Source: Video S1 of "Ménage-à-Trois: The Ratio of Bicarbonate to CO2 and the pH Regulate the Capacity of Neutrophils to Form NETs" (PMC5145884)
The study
The authors take neutrophils freshly isolated from the blood of healthy human donors, culture them in media with different bicarbonate, CO2 and pH, and test whether these conditions affect the release of neutrophil extracellular traps (NETs, extracellular decondensed chromatin carrying cytoplasmic and granular proteins).

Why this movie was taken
It is the live-imaging part of the tests of bicarbonate alone. Neutrophils are in isotonic HBSS with 75 mM bicarbonate and 1% BSA; the caption lists no other stimulus and does not state the CO2 level. Green is Hoechst 33342, a DNA dye that can enter intact cells. Red is propidium iodide, a DNA dye normally kept out by an intact plasma membrane. The grey background appears to be a transmitted-light image. Single panel, with no control condition alongside. One image every 30 s for 30 min; the printed clock is in seconds (0 to 1800). Scale bar 20 µm.

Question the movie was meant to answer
What happens to the neutrophils and their DNA over 30 min in this medium, and does it differ from cell to cell?

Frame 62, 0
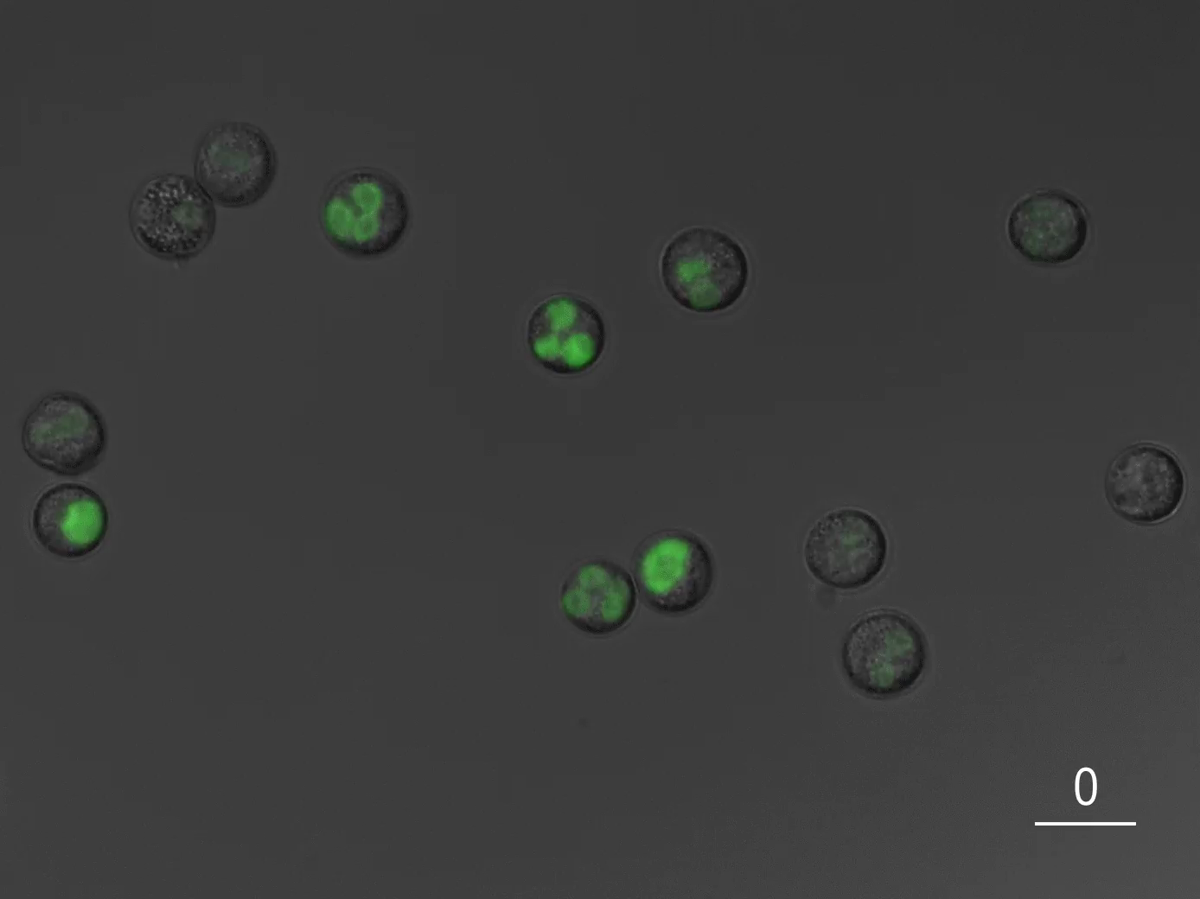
Human neutrophils are short-lived blood phagocytes with a segmented nucleus, its compact chromatin lobes joined by thin bridges, in a cytoplasm packed with granules of proteases and antimicrobial proteins. Normally they adhere, crawl, engulf and degranulate. Under some stimuli they instead decondense their chromatin, mix it with granule and cytoplasmic proteins, and release it as NETs. Here the challenge is 75 mM bicarbonate, about three times the plasma level, at ambient CO2 according to the movie's title card. With so little CO2 to balance it, the medium is probably alkaline, so the cells could respond to pH, to bicarbonate itself or to ion transport; the movie reports no pH. Hoechst reports nuclear shape in intact cells, and propidium iodide entry would report loss of the plasma membrane barrier.

At the start, all thirteen cells still hold their DNA and exclude propidium iodide. They are round, with granular cytoplasm and no leading edge, so none is visibly crawling. Several nuclei show separate lobes, clearest in the three-lobed cells. Two strongly stained nuclei look like a single rounded mass, possibly early lobe fusion, or just lobes overlapping along the line of view. Hoechst intensity already differs greatly between neighbours. All should carry the same DNA content, so this probably reflects unequal dye entry or efflux, chromatin accessibility or focal height. The cells therefore may not start from the same state.

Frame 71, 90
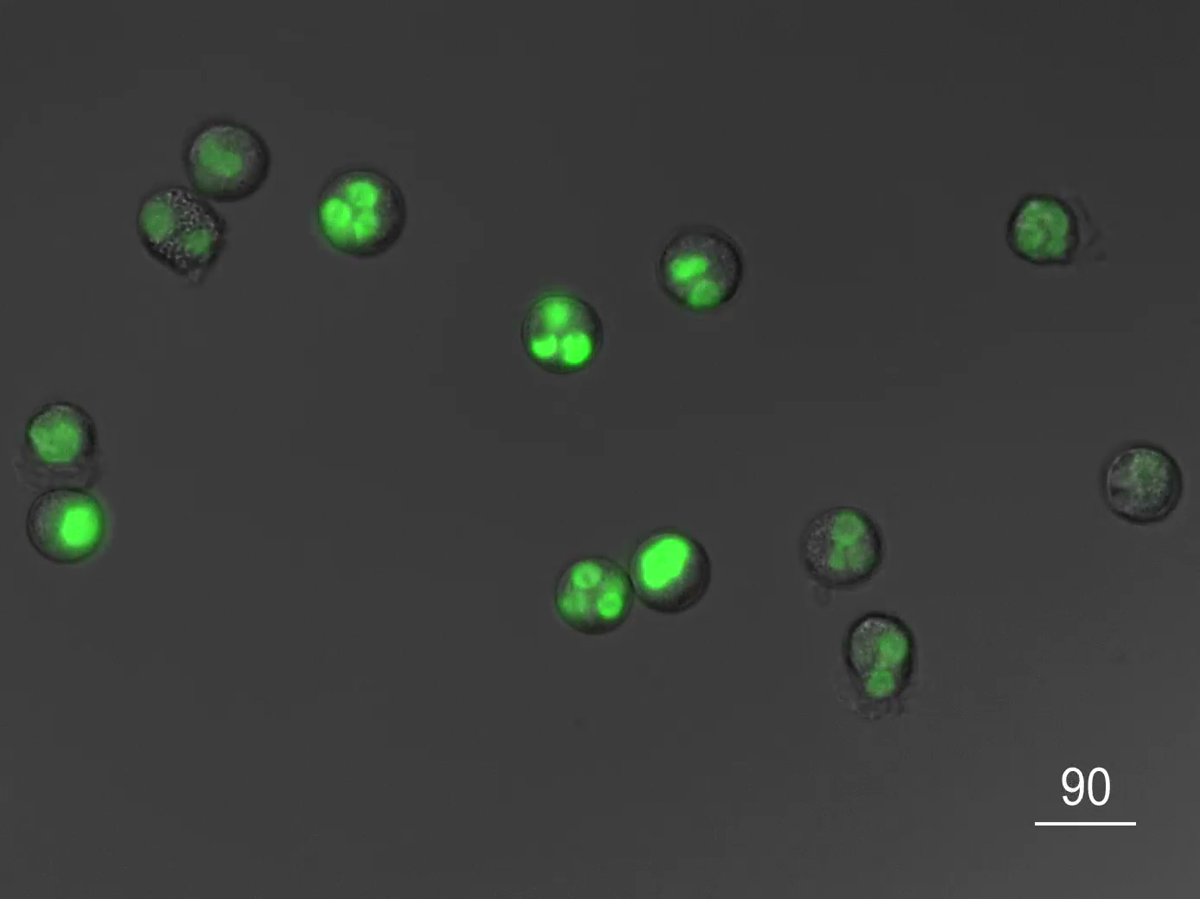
Four of the thirteen neutrophils have begun to polarise and push out thin protrusions, probably by actin assembly as they settle and attach. The coarsely granular cell of the touching pair changes shape first, by 30 s. The upper cell of the left pair and the lowest cell follow by 60 s, and the isolated cell at upper right by 90 s. Bicarbonate could be driving this, but so could contact with the glass, and there is no control to separate them.

Hoechst rises in every nucleus, most likely because dye is still entering and binding. Lobes stay separate and do not visibly swell, so the brightening is not evidence of decondensation. It supports unequal dye loading as one cause of the starting differences. All four protruding cells began weakly stained, while the brightest cells remain round, hinting that membrane or activation state differs between them. No cell admits propidium iodide, and no DNA has escaped.

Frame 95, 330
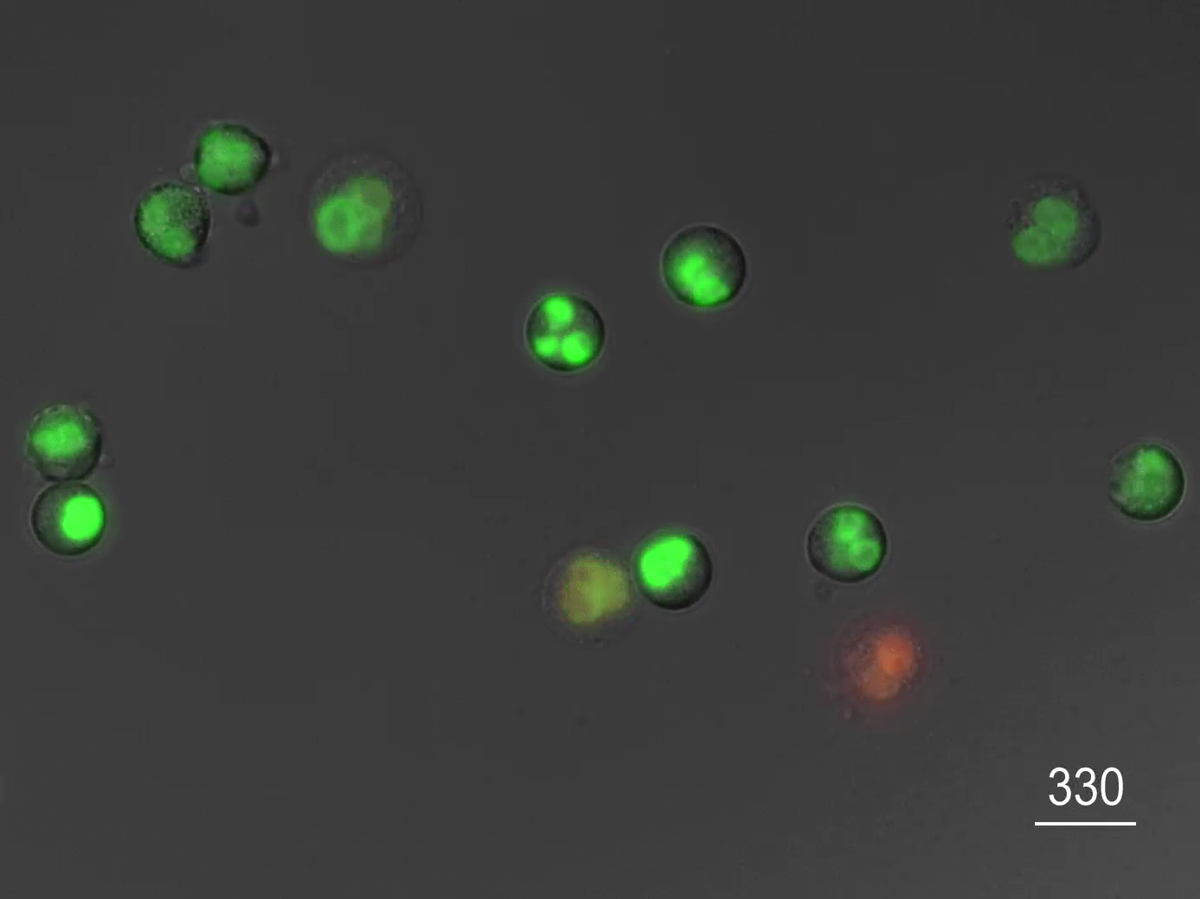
Four of the thirteen neutrophils have now begun a fast breakdown, and two have clearly lost their plasma membrane barrier. The lowest cell puts out a rounded bleb by 180 s, swells and dims in Hoechst by 210 s, then admits propidium iodide from 240 s. In the four-lobed cell of the central pair, Hoechst first outlines the lobe rims, then the lobes blur into one broad mass in a swollen cell by 270 s, and propidium iodide has entered by 300 s. Nuclear disorganisation thus precedes detectable permeability in that cell. The well-stained three-lobed cell and the upper-right cell are swollen and pale by 330 s, without clear dye entry.

The protruding upper-right cell and the left pair's upper cell also become ringed by rounded blebs from about 150 s, probably where membrane has come loose from the actin cortex. In ionomycin-treated neutrophils, shedding of membrane vesicles is the first visible step of NETosis and follows actin disassembly (PMC7502743). Here the upper-right cell breaks down within about three minutes while the left cell holds, so blebbing sets no fixed delay.

Swelling and lost optical contrast suggest failing volume control and cytoskeleton. Chromatin decondensation is plausible, but lytic necrosis could look similar. DNA remains cell-sized, so NETs are not evident.

Two of the four never visibly protruded, so protrusion isn't required. Both single-mass nuclei stay compact, weakening my early-fusion suggestion.

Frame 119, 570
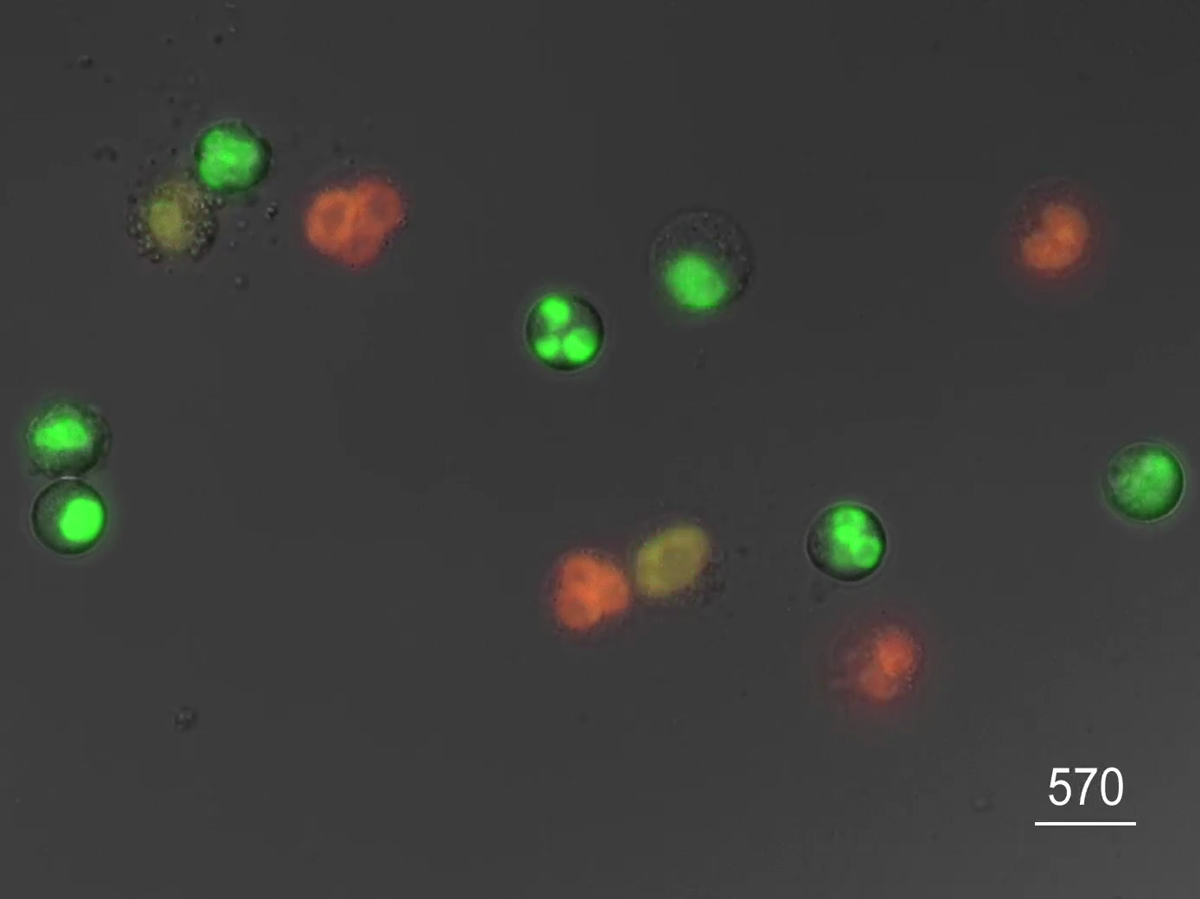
Breakdown now spreads cell by cell, as if each neutrophil crosses its own threshold. Six of thirteen have lost their membrane barrier, and a seventh is following. The two swollen cells clearly admit propidium iodide from about 360 s. The large-nucleus cell of the central pair is compact at 450 s, swells by 480 s, and by 510 s is pale and already admitting propidium iodide. The upper central cell has swollen and paled by 570 s, its lobes no longer clearly resolved, still without propidium iodide.

In the upper central cell Hoechst has dropped by about a quarter by 570 s, before propidium iodide appears, and the coarsely granular cell's Hoechst slips from 390 to 480 s in the same order. Dye competition therefore cannot explain the first loss; chromatin loosening or dye leakage could. The central-pair cell shows that neither strong staining nor a single-mass nucleus protects.

The coarsely granular cell frays at its edge by 510 s, then clearly admits propidium iodide by 540 s amid scattered particles, probably granules or membrane fragments without detectable DNA. Chromatin elsewhere stays near its cell, often with lobes outlined, so this is lysis, with nuclear loosening plausible but no evident NETs. Six cells remain intact.

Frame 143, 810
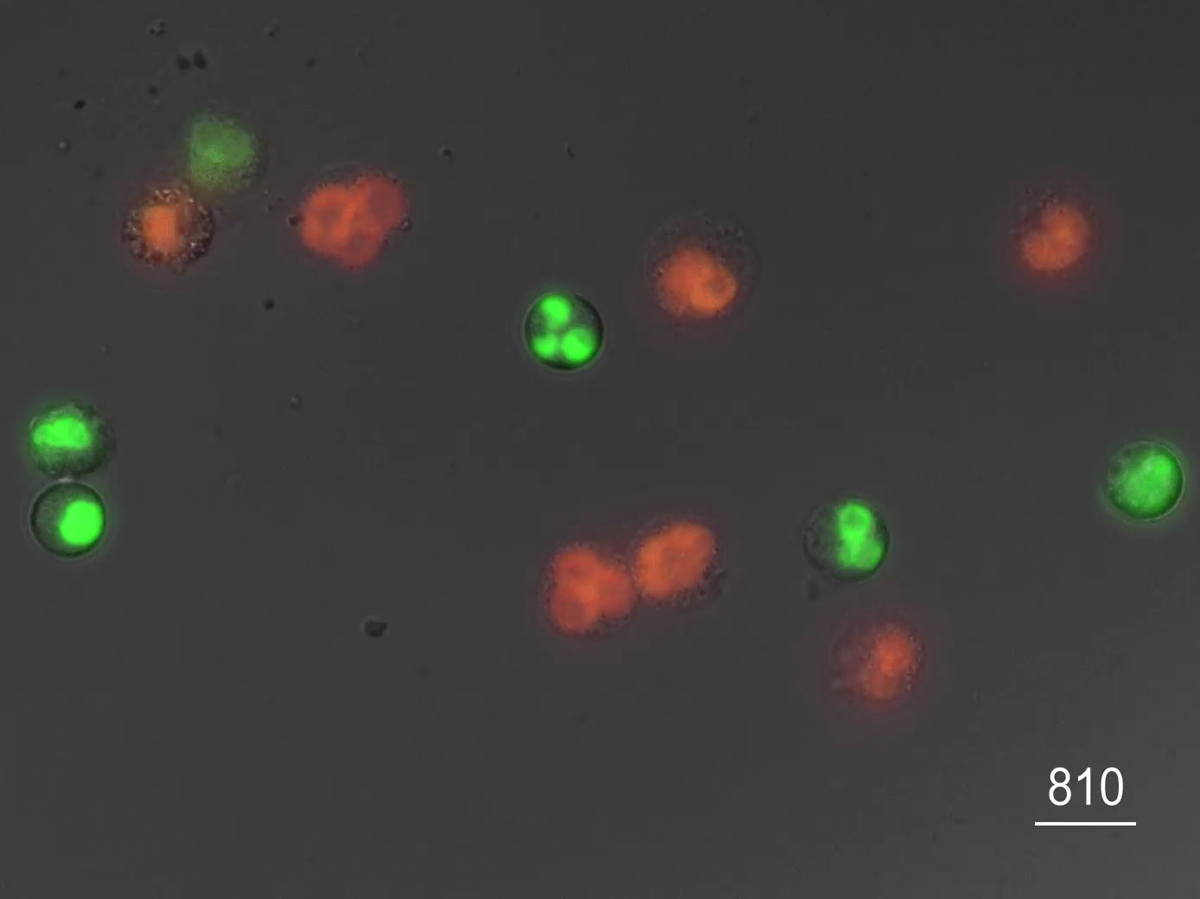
Two more neutrophils enter the breakdown sequence while earlier ones finish it, leaving eight of thirteen permeable, the eighth only faintly, one failing and four intact. The upper central cell repeats the order seen before: its Hoechst is already falling, then propidium iodide appears by 600 s and builds over minutes, as expected if dye enters gradually through a leaky membrane. One lobe becomes outlined inside its faint cell ghost, so its DNA remains a nucleus-sized body and has not visibly filled the cytoplasm.

The brightly stained partner of the granular cell holds until 750 s. By 780 s it has swollen, paled and lost much of its Hoechst signal, and a faint propidium iodide signal appears by 810 s, so its whole collapse takes about a minute. The right-hand three-lobed cell pales at its edge and shows rim-outlined lobes by 810 s, probably chromatin redistributing before permeability. The upper cell of the left pair protruded early yet stays intact, so protrusion doesn't predict rapid death. NETs are still not evident.

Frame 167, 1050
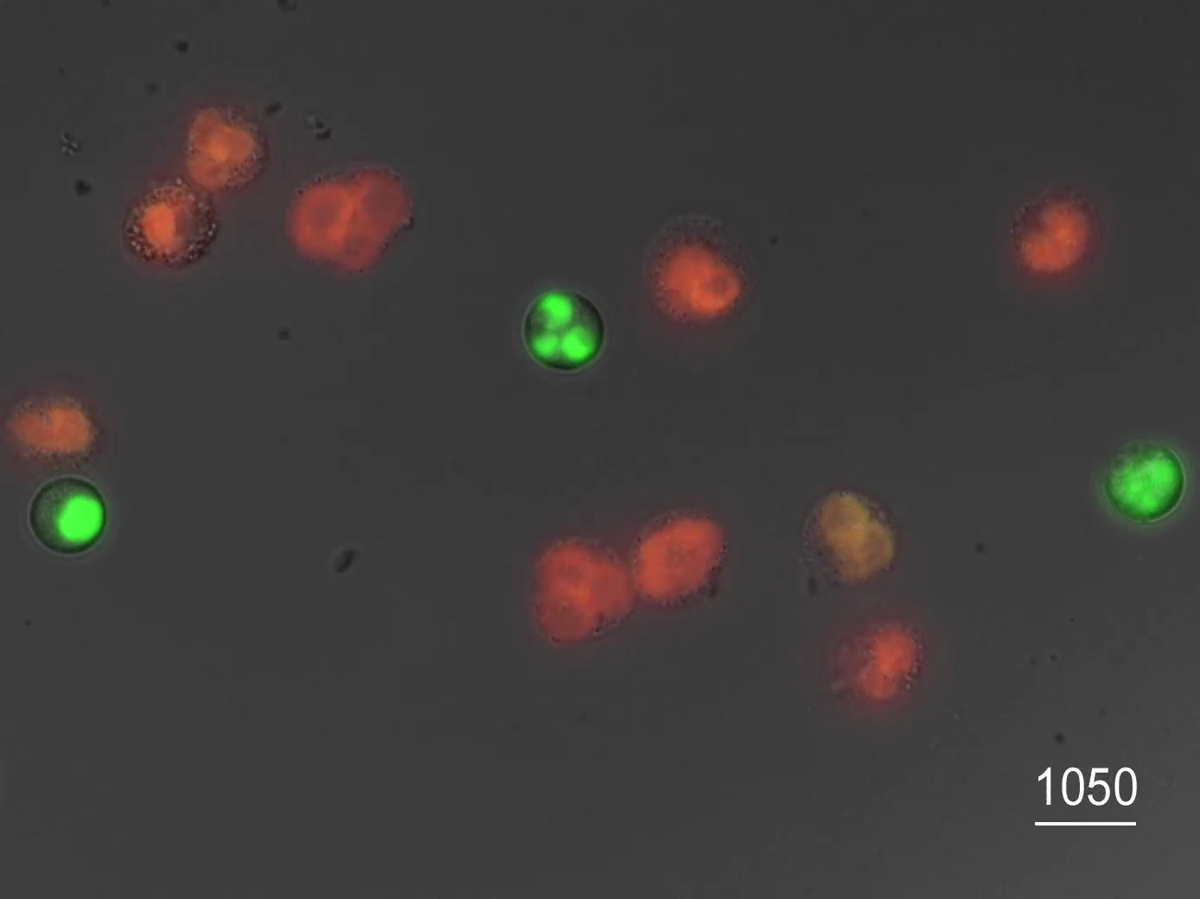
Two more neutrophils lose their membrane barrier and the granular cell's partner completes its lysis, making ten of thirteen permeable and three intact. In the partner, lobes become distinct again as propidium iodide builds from 840 s, so its lobed nucleus outlasted lysis. The right-hand cell pales and its nucleus broadens by 840 s, Hoechst fades by 870 s, and propidium iodide is detectable by 900 s. In the left pair's upper cell, Hoechst dims by 870 s and the cell swells by 900 s, then propidium iodide stains one side of the nucleus by 930 s before the rest, probably through a local membrane breach.

Nuclear DNA in the right-hand cell now covers nearly twice its area at 810 s, and the four-lobed nucleus of the central pair, permeable for over twelve minutes, has grown by about 40% in this interval alone. This strengthens the case for chromatin loosening, though passive swelling after lysis could contribute. No DNA strands are evident outside the cells, so NET release remains unproven.

The left pair's lower cell stays compact beside its lysed neighbour, so contact with a dying cell isn't enough to trigger rapid death.

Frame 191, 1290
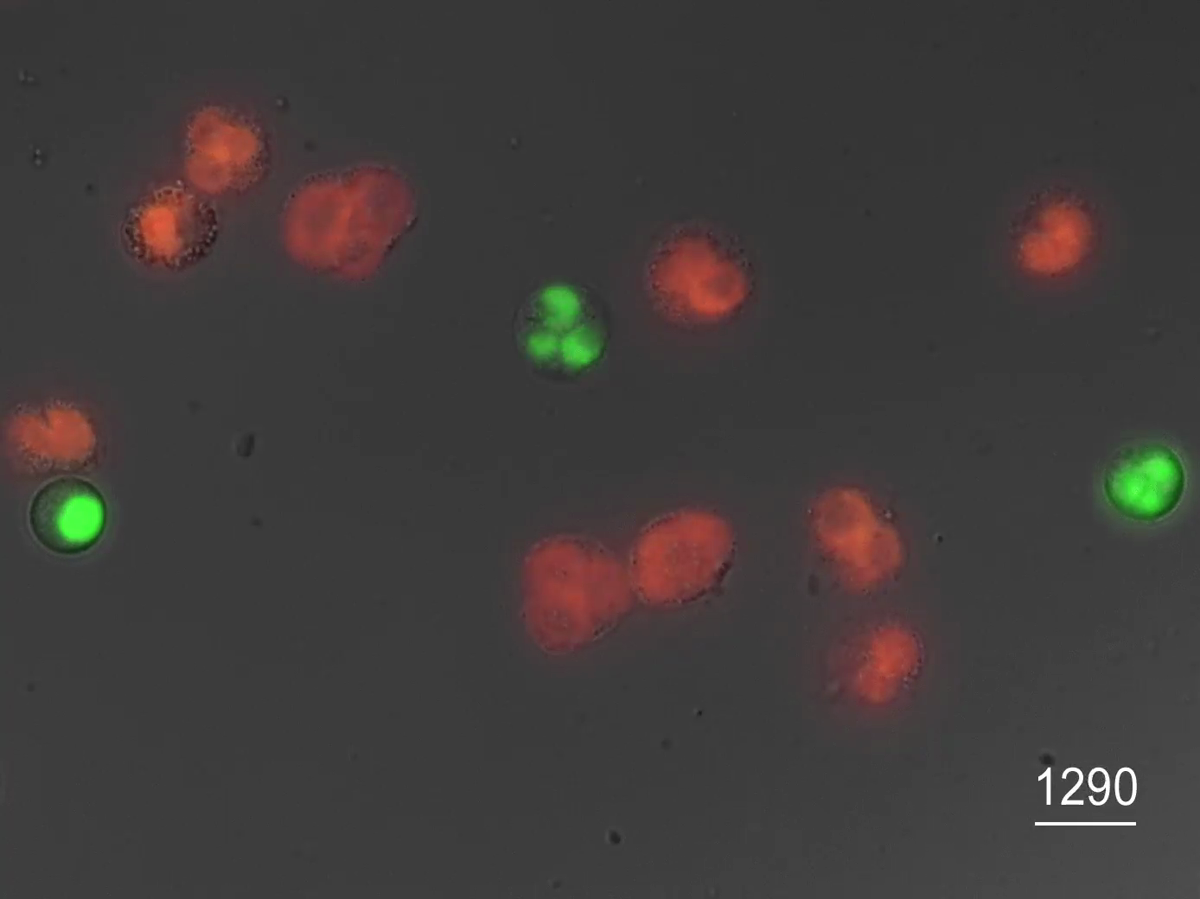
Breakdown now reaches a long-resistant neutrophil, leaving ten of thirteen permeable, one failing and two intact. The central three-lobed cell keeps its tight outline through 1230 s; Hoechst begins to fall at 1260 s, and by 1290 s the cell has swollen and lost its sharp edge, without detectable propidium iodide. Its lobes remain separate, so lobe merging isn't needed for the first Hoechst loss. The wait thus varies by many minutes, while visible collapse takes about one to two minutes, supporting a threshold, perhaps in ion or volume control.

In the right-hand permeable cell, propidium iodide builds gradually as Hoechst fades, and two lobes re-emerge. Its DNA nevertheless keeps spreading, to more than twice its area before lysis, so chromatin can loosen within lobes that stay recognisable.

Nuclei in the central pair and the upper-left three-lobed cell also expand, each by about a third in four minutes, their lobes becoming less distinct, while the upper-right and coarsely granular cells' nuclei stay compact. Chromatin therefore probably loosens unequally after lysis, by enzymatic or passive swelling, but no DNA strands are evident outside cells.

